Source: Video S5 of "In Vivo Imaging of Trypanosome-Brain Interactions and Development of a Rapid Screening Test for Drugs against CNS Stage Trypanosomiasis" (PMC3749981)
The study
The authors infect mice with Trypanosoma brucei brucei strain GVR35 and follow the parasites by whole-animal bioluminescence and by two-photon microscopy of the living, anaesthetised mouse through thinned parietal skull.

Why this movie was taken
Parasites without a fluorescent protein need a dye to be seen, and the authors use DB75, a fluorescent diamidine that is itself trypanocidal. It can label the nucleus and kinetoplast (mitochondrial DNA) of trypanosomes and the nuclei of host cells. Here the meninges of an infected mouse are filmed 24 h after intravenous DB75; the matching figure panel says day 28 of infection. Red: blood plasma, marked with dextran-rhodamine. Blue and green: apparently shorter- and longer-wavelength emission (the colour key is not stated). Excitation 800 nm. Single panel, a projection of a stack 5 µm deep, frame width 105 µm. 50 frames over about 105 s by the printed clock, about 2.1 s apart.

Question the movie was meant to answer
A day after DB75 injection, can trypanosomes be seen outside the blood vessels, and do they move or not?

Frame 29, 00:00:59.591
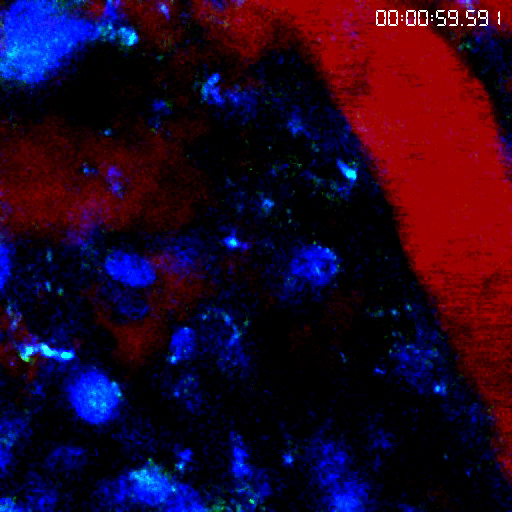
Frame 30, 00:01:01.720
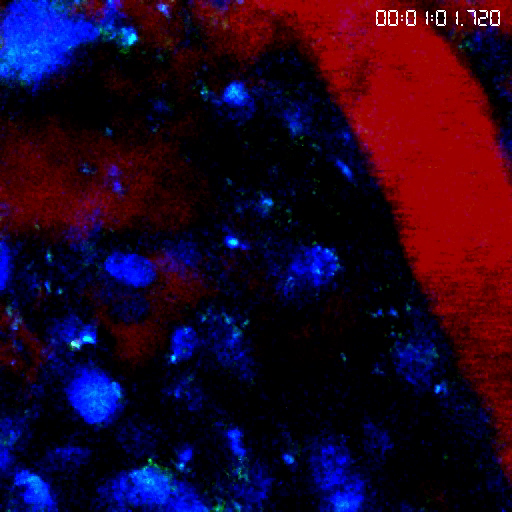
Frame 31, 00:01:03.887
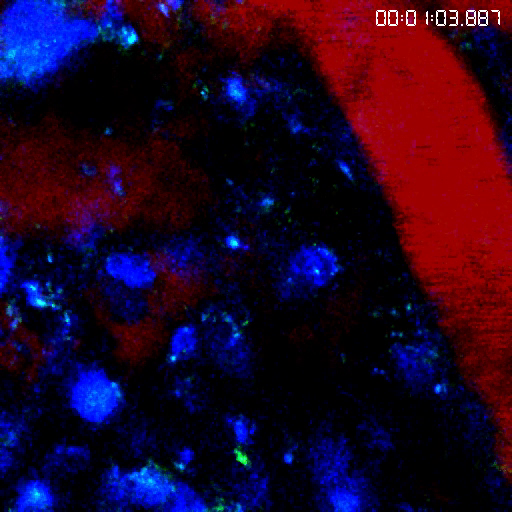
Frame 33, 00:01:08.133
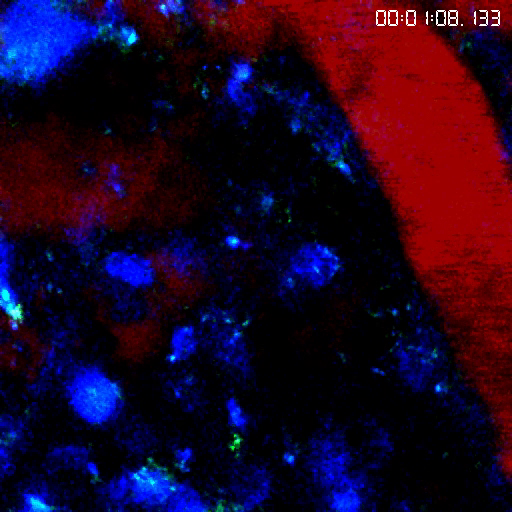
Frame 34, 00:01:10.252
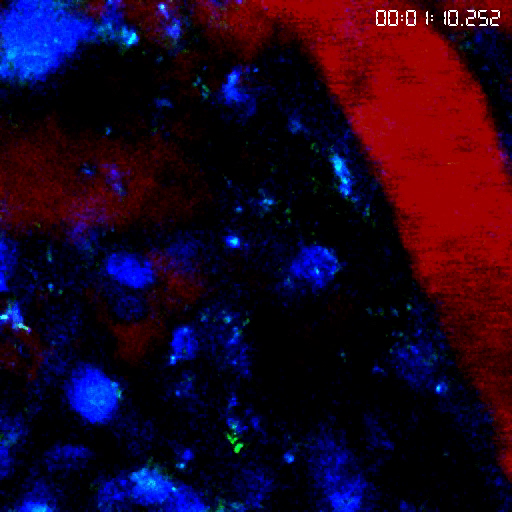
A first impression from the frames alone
The longer-wavelength end of the swimmers sometimes trails and sometimes leads. At 59.6-61.7 s the longer-wavelength part lies at the rear of the body moving into the tissue. At 63.9-74.3 s the strong patch follows 5-6 µm behind the body near the lower host cells. At 93.8-95.9 s the strong longer-wavelength end is at the front as the tapered body moves back toward the dextran patch. If the signal marks a fixed structure such as nucleus or kinetoplast, one of these may be backward swimming, which is known in T. brucei among obstacles. That would be useful for escaping dead ends in meningeal tissue. It could instead be a mobile or different organelle, or two different parasites.

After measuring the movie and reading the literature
Trypanosome colour switch is not proven backward swimming
The slow movie cannot show whether its parasites swim backwards; in a faster movie of the same paper one of four parasites in the brain lining drifts about 8 micrometres back tail-end first without turning, but this could be jostling rather than a true reverse gear.

The test this idea needs, a polarity marker followed faster than the parasite can turn, cannot be made in Video S5. Where it could be made, in Video S3, one parasite of about four moved tail-end first, and a step-order test did not separate that from jitter.

Bloodstream trypanosomes normally swim flagellum-first, kinetoplast near the rear (established knowledge). The first reader saw green DB75 signal sometimes behind and sometimes ahead of swimmers.

One of the three events is solid. Near the lower host cells a blue body and a green patch travel together for nine frames, about 22 µm at 1.3 µm/s, 4.5-6.9 µm apart, green behind in 7 of 8 steps. S3, where the authors report labelled nucleus and kinetoplast, gives similar spacing in two parasites. A forward swimmer with a rear DB75 compartment is the simplest reading. The organelle is inferred: DB75 changes colour with exposure and enters acidocalcisomes, and the same group later saw mixed colours in one parasite.

The opposite case is one interval, 93.8-95.9 s: offset 1.4 µm, step 6.7 µm, a second parasite alongside. A parasite in S3 swings its axis about 180 degrees in 1.8 s, so a turn between S5 frames would go unseen. The event at 59.6 s is too weak to score.

In S3 one parasite moves 16.2 µm dim-spot-first, then nets 7.7 µm back bright-spot-first while its axis stays between 72 and 141 degrees. Host nuclei do not drift. Whichever spot is the kinetoplast, one leg is posterior-first: that is seen. Active reverse swimming is untested, and two measurements speak against it. Shuffled steps give an equal backward run in 27% of cases, and most of the fast return comes as a neighbour approaches from behind, from 11 to 6 µm. In the right-hand swimmers all four scored segments go dim-spot-first (8.1, 5.7, 6.2 and 8.8 µm).

Backward swimming by beat reversal is known for T. brucei in collagen and pillars, and in living tissue for T. carassii. The source paper's Figure 5, Figure S6 and captions show labelling and counts, not direction; the follow-up describes irregular confined movement in the same tissue. What might be new is a single polarity-marked case in mammalian meninges, and it is fragile.

Many S3-type tracks at 8 or more frames per second, ideally with a flagellar marker, would settle it.

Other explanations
A. Two different parasites, blue and green, in the lower track. For: the patch is almost blue-free, and the caption mentions occasional green trypanosomes. Against: order and spacing kept for 9 frames. About 15%. B. Projection smear. For: S5 is a projection and patch-swimmer steps reach 13 µm. Against: in the lower swimmer 6 of 8 steps are smaller than the smallest offset; blurring S3 over 10 frames weakened the colour offset to 0.7-1.5 µm but did not invert it, so smear alone is not shown to make the switch. C. Channel misregistration: offset direction differs between swimmers, so rejected. D. Other organelle or concentration-dependent colour: DB75 shifts from 465 to 558 nm on long exposure and enters acidocalcisomes (PMC2689252). Not excluded; green then need not mark a pole. E. Host cell with a green inclusion: T cells in infected dura average 9.8 µm/min, about eight times slower. Unlikely. F. For S3: back-and-forth jitter, a push by the neighbour, or recoil from attachment. Jitter and push have direct support.

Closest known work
Nearest for behaviour: PMC3499580 (opened), T. brucei in collagen networks and narrow pillars; about half of persistent swimmers go backward by flagellar beat reversal. Same species and kind; in vitro, with the beat resolved. PMC6759355 (opened): T. carassii swims backward in vivo in the zebrafish fin; different species and host. PMC4752354 (opened): backward swimming including T. brucei in wet blood films. Nearest for tissue and colour: PMC4400075 (opened), same group and mouse dura; furamidine gives blue or red nucleus and kinetoplast, or red nucleus and blue cytoplasm; a trypanosome struggles through collagen; irregular movement confined within localities under 30 µm. That already covers two-colour parasites and irregular movement. PMC2689252 (opened): DB75 colour shift. PMC5595162 (opened): trypanosomes squeezing among dural collagen. PMC6767366, PMC10667367, PMC10651106 and PMC4956260 appeared in searches, not opened. Left as possibly new: polarity-marked posterior-first displacement in mouse dura, one parasite.

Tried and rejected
Channel shift, drift and duplicate frames were rejected as causes. The blur simulation did not invert polarity, so smear is not claimed as a proven cause. Frames 41-44 were rejected as polarity evidence because of saturation. The sustained S3 reversal was weakened: shuffle p = 0.27; without frames 27-29 the largest backward run is 6.0 µm; the frame-17 break was chosen after looking. Other S3 segments: 4 of 4 right-hand ones move dim-spot-first (8.1, 5.7, 6.2, 8.8 µm), with one short backward stretch of 2.8 µm; the neighbour nets 2.5 µm bright-spot-first over frames 13-19 while changing orientation. Identities of two right-hand parasites can swap at frames 18-19. Spots were picked from automatic maxima and linked by hand.

